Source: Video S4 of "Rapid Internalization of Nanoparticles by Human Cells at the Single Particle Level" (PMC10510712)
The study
The authors add fluorescent carboxylated polystyrene nanoparticles (40, 100 or 200 nm) to cultured human cells and follow single particles at the outer cell membrane by live-cell microscopy, recording how long each stays there and what happens to it next.

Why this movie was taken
It is an example from the shorter time-scale confocal series, filmed in a single focal plane. Human embryonic kidney (HEK) cells are stained with the plasma membrane dye CellMask Orange (red); a 100 nm yellow-green particle is shown in cyan, in serum-containing medium left on the cells at 37 °C. In this series the membrane was imaged only before and after the particle frames, so the red channel may not report membrane movement between frames. Single panel; the white arrow in the first frame marks the place or particle of interest. The printed clock runs from 0.00 to 12.50 s, 11 frames, about 1.25 s apart. Scale bar 5 µm.

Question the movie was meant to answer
Where is the particle relative to the outer cell membrane in each frame, and how does its position change over time?

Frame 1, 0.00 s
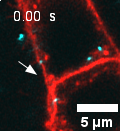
These HEK cells lie against one another, and CellMask Orange outlines their plasma membranes, with the brightest border probably two apposed membranes too close to resolve. The membrane is a fluid lipid bilayer backed by cortical actin. A 100 nm carboxylated particle in serum normally acquires a protein corona, then diffuses to the surface, where it may bounce off, slide, bind or be engulfed. Clathrin-coated pits can carry cargo of about this size, but in other cell lines they last about a minute on average [PMC2731173], so a 12.5 s record mainly tests contact, dwell and rapid displacement, and perhaps faster entry.

Several particles have already met the cells. One faint particle overlaps the thin membrane just above the arrow, and another sits on the thick border below the three-way junction. Two more lie about 0.8 and 1.3 µm from the nearest bright border, beside dye-positive membrane that may be endocytic vesicles or sloping surface; one optical plane cannot prove they are inside. A larger, irregular signal off the left border could be an aggregate or one particle moving during the scan. No distinct particle occupies the arrow's tip itself, so whether it marks the nearby particle or a site where one will arrive remains open. A still frame cannot distinguish binding from passing contact.

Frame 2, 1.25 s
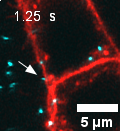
The particle the arrow probably marks has now reached the cell surface: it sits just beyond the arrow's tip, its centre roughly 0.3 µm outside the CellMask border beside the three-way junction and its edge touching the dye signal. That spot was empty 1.25 s ago. Its signal spans only two or three scan lines, about half the height of the surface-held particles, so it probably moved away or out of focus while being scanned; it is not yet clearly bound, and this could be first contact or a near pass. The membrane image is not refreshed, so the gap is approximate.

The space to the left behaves as open medium. Several particles have appeared there, some streaked, as expected when they move during the scan. A free 100 nm sphere at 37 °C should diffuse several micrometres in 1.25 s, so individuals cannot be matched between frames.

By contrast, the particles on the thin membrane, on the thick border and beside the right-hand membrane shifted by less than about 0.2 µm, so they are restrained by binding, confinement or uptake. Another signal now overlaps the lower border.

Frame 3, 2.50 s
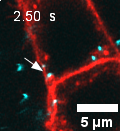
A particle, apparently the tracked one, has moved from just outside the cell onto membrane-rich material at the three-way junction. It shifted about 0.8 µm, and the arrow moved with it, which supports my guess about which particle is marked. Its centre now overlaps the edge of a CellMask-positive knob, roughly 0.4 µm to the cell side of the thin border. That alone does not show entry: the particle could be riding on a sloping surface or fold, above or below the plane, or the border may have shifted since its image was taken. Speed alone does not exclude entry either, because 100 nm polystyrene particles were inferred to be endocytosed immediately on binding in other cells [PMC4273230]. The short step and rounder signal suggest hindered motion, such as weak tethering or sliding, though one step cannot exclude free diffusion or a different particle.

The faint particle on the thin membrane moved about 0.5 µm along it, so it is more mobile than I implied, whereas the one on the thick border barely moved. One of the right-hand pair moved about 0.4 µm toward its partner, so it too is mobile. The signal on the lower border has been replaced by weak, diffuse signal, consistent with brief contact or passage out of focus.

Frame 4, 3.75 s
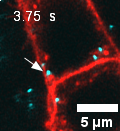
The tracked particle is still held near the junction, now beside the CellMask-positive knob rather than on it. It stepped back about 0.35 µm, staying roughly 0.4–0.5 µm to the cell side of the thin border. A free 100 nm sphere would rarely move so little in 1.25 s, so this second short step strengthens the case for tethering or confinement at a fold. Losing overlap with the dye does not show entry: the border image is old, and the particle could be on sloping membrane or outside a border that has since shifted.

The thick-border particle also moved about 0.35 µm, to the border's cytoplasm-facing edge, so it is less fixed than I implied. Slack in a tether, lateral sliding or local membrane movement could explain this. The other cell-associated particles moved only 0.1–0.2 µm, in differing directions, which argues against simple stage drift. Particles in the medium keep rearranging, so restraint remains specific to the cells.

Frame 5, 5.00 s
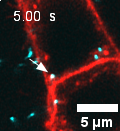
The tracked particle has moved back onto the CellMask-positive knob at the three-way junction, so it is still held there but not fixed. Its step, about 0.65 µm toward the junction, reverses the previous one, leaving it roughly 0.8 µm to the cell side of the thin border. To-and-fro motion over less than a micrometre fits loose tethering or confinement in a membrane fold better than steady inward transport. Overlap cannot separate surface attachment from uptake, because the knob was imaged earlier and could lie above or below the particle within the optical section.

The thick-border particle also returned, about 0.25 µm back onto the dye signal, which supports local slack or sliding over entry. The pair beside the right-hand membrane shifted less than 0.2 µm.

The faint thin-membrane particle is no longer clear at its last position, which the arrowhead partly covers. Pale signal on the border about 0.9 µm away may be the same particle or a newcomer, since others have appeared just outside it.

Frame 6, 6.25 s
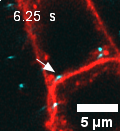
The tracked particle has left the CellMask-positive knob and now lies against the upper edge of the thick cell-cell border, just past the three-way junction, its centre about 0.4 µm from the midline. It shifted about 0.75 µm, still far less than the several micrometres expected of a free sphere, so it remains hindered. Being confined to the knob, which I favoured, no longer fits: the last two steps have both carried it away from the thin border, now about 1.5 µm behind it. It may have slid or hopped along a membrane face or fold while loosely held; its elongation along the border fits motion during the scan. Motor-driven transport of a newly formed vesicle could also give this speed. Uptake within seconds cannot be dismissed, but the single plane with its old membrane image cannot show entry.

The lower particle on the thick border slid about 0.4 µm along it. One of the right-hand pair shifted about 0.6 µm toward the dye-positive spot while its partner stayed put, so the two are held differently. Weak signal lies on the thin border about 0.5 µm nearer the junction than the faint particle was at 3.75 s, possibly the same particle still sliding.

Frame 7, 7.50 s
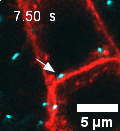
The tracked particle stays held beside the thick cell-cell border and creeps along it. Its step of about 0.3 µm continues away from the three-way junction, leaving its centre just off the brightest CellMask signal on the same side and nearly 2 µm from the thin border. Three successive steps away from the thin border make simple to-and-fro tethering less likely, but this one was small. It is probably loosely bound and sliding along a membrane face or fold. Slow transport after uptake remains possible, because neither the single plane nor the old membrane image shows which side of the bilayer it is on.

The lower thick-border particle moved a further 0.3 µm along the border, also consistent with lateral sliding. Of the right-hand pair, one barely moved, while the other apparently reached the edge of the dye-positive spot, about 0.65 µm away; this overlap does not establish that it entered a vesicle.

New particles lie just outside the left border, but single appearances cannot distinguish binding from passing.

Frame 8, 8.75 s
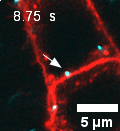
The tracked particle keeps travelling along the thick cell-cell border, away from the three-way junction. It moved about 0.85 µm, after only 0.3 µm in the previous interval, and its rounder signal now overlaps the CellMask edge about 2.6 µm from the thin border. Following the border's line fits a particle loosely held at a membrane face or fold and sliding along it. A run in one direction could be chance in such guided diffusion. About 0.7 µm/s is also within the range of microtubule motors, so vesicle transport remains possible, but the uneven steps and old membrane image do not establish it.

The lower thick-border particle barely moved, so its sliding has paused. Both particles just outside the left border are gone, suggesting passing or very brief contact. Of the right-hand pair, the one at the dye-positive spot has vanished, so that overlap was not stable in-plane capture; it may have left focus or detached. Its partner shifted only about 0.3 µm.

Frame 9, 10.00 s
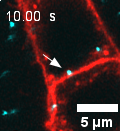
The tracked particle is still held against the same face of the thick cell-cell border, but its travel has slowed again. It crept about 0.3 µm farther from the three-way junction after the previous 0.8 µm step, and its edge still overlaps CellMask, about 3 µm from the thin border. Five successive steps have now led away from that border. A guided random walk would give such a one-way run by chance perhaps one time in sixteen, so loose binding with sliding along the membrane remains plausible. Its step sizes imply mobility tens of times below that of a free 100 nm sphere. Stop-and-go vesicle transport could look similar, and the old membrane image still cannot show uptake.

The lower thick-border particle moved under 0.2 µm, and the right-hand one about 0.3 µm without nearing the dye-positive spot, so both remain restrained. New particles in the medium lie well off the left border, with no clear contact.

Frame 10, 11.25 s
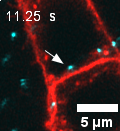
The tracked particle has begun to leave the thick cell-cell border, toward the interior of the upper cell, while still drifting along it. Its roughly 0.65 µm step combines about 0.5 µm away from the border with about 0.4 µm farther from the three-way junction, leaving its centre about 0.8 µm from the midline and clear of strong CellMask signal. This weakens my picture of sliding along one membrane face. It could still be on weakly stained sloping surface above or below the plane, or on border that has shifted. Movement of an internalised vesicle now fits somewhat better, but dye-free surroundings in one plane do not prove uptake. The short step still argues against free diffusion.

The lower thick-border particle shifted about 0.3 µm and the right-hand one about 0.2 µm, so both remain restrained. A new particle overlaps the upper cell's right border, as first contact or a pass; other particles have come and go on that far side, so medium probably lies there too. Faint signal beside the upper left border has been in nearly the same place since 0.00 s, with a dip at 6.25 s, and may be a restrained out-of-focus particle.

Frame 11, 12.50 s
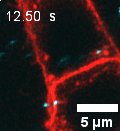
The tracked particle's hold near the cell border has ended, at least in this plane: no compact spot remains at its last position, and the arrow is gone. Two faint streaks lie over the upper cell, about 1.3 and 1.7 µm away. Nothing comparable crossed the open interior of this cell in the earlier frames, although the medium beside it was busy throughout, so an unrelated passer-by arriving just now would be a coincidence. One or both streaks may be the tracked particle, released and moving fast slightly out of focus above or below the cell. Unrelated particles remain possible, as does sinking out of focus with or without uptake. If it was released, its step away from the border at 11.25 s may have been the start, making my leaning toward vesicle transport less secure.

The lower thick-border particle shifted about 0.3 µm toward the border's opposite edge, and the right-hand one under 0.2 µm, so both stay restrained. A newcomer touches the border's medium-facing edge, while the particle on the right border has gone, consistent with brief contact. The faint upper-left signal has dimmed to about its level at 6.25 s, a dip from which it recovered, so it may still be restrained nearby.

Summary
HEK plasma membranes are fluid bilayers with an actin cortex, on which a corona-coated particle can bind, slide, detach or be engulfed. The arrowed particle was first recognised just outside the thin border at 1.25 s, not yet clearly bound. By 2.50 s it, or a similar particle, overlapped a CellMask-positive knob at the three-way junction, and it stayed near there until 5.00 s. From 6.25 to 10.00 s it moved about 1.4 µm along the thick cell-cell border, stepped away toward the upper cell's interior at 11.25 s, and had no compact signal there at 12.50 s. If every frame shows the same particle, its steps of 0.3–0.9 µm imply a diffusion coefficient near 0.1 µm²/s, versus roughly 6 µm²/s when free. Two readings remain. Loose attachment to a membrane face or fold, followed by release, fits the uneven steps and the fast, faint streaks in the last frame. Rapid uptake and vesicle transport fits the position on the cell side of the border from 2.50 s; it is not too fast to consider, because the study reports that most internalised 100 nm particles in its faster recordings entered within 5 s. I lean only slightly toward the first. Meanwhile one particle on the thick border and one beside the right-hand membrane stayed within about 1 µm throughout, while others touched briefly or passed.

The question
Partly answered. In the focal plane, the particle was not identifiable at 0.00 s, about 0.3 µm outside the dyed border at 1.25 s, on or beside junctional membrane 0.4–0.7 µm to the cell side of that border from 2.50 to 5.00 s, 0.2–0.4 µm from the midline of the thick border from 6.25 to 10.00 s, about 0.8 µm from it at 11.25 s, and not identifiable at 12.50 s. For its other recordings the study counts a particle as internalised when its peak lies at least 0.24 µm from the membrane peak; the inward offsets at 2.50–5.00 s and 11.25 s exceed that. They still do not show that it crossed the bilayer: the same CellMask image is used throughout, one plane cannot separate sloping surface from cytoplasm, and the final loss could be detachment or movement out of focus. What the frames support is roughly 9 s of hindered motion near membrane.

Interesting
First, the tracked particle and one of the right-hand pair both moved the same way along the thick border (the latter about 2 µm by 7.50 s). This could reflect guidance by a fold, vesicle transport or chance. Cortical actin flow looks too slow: one virus carried along a filopodium averaged 0.08 µm/s [PMC2777510], against about 0.4 µm/s here. Confidence is low: two tracks may agree by chance. Fast volumetric imaging with actin or microtubule inhibitors would test it.

Second, holding strength seems to vary: two particles stayed within about 1 µm for 12.5 s while others travelled or vanished. Different receptor numbers, corona, membrane geometry or uptake state could explain this. I am fairly confident of the mobility difference, not its cause. Comparing tracks with and without serum, plus an extracellular quencher to identify internalised particles, would help.

Third, the tracked particle stayed within about 0.7 µm of the membrane-rich junction for three frames before it travelled, although it spent longer in all along the thick border. Folds might retain particles by offering more contact area. One track makes this speculative; mapping dwell times against simultaneously imaged three-dimensional membrane would test it.

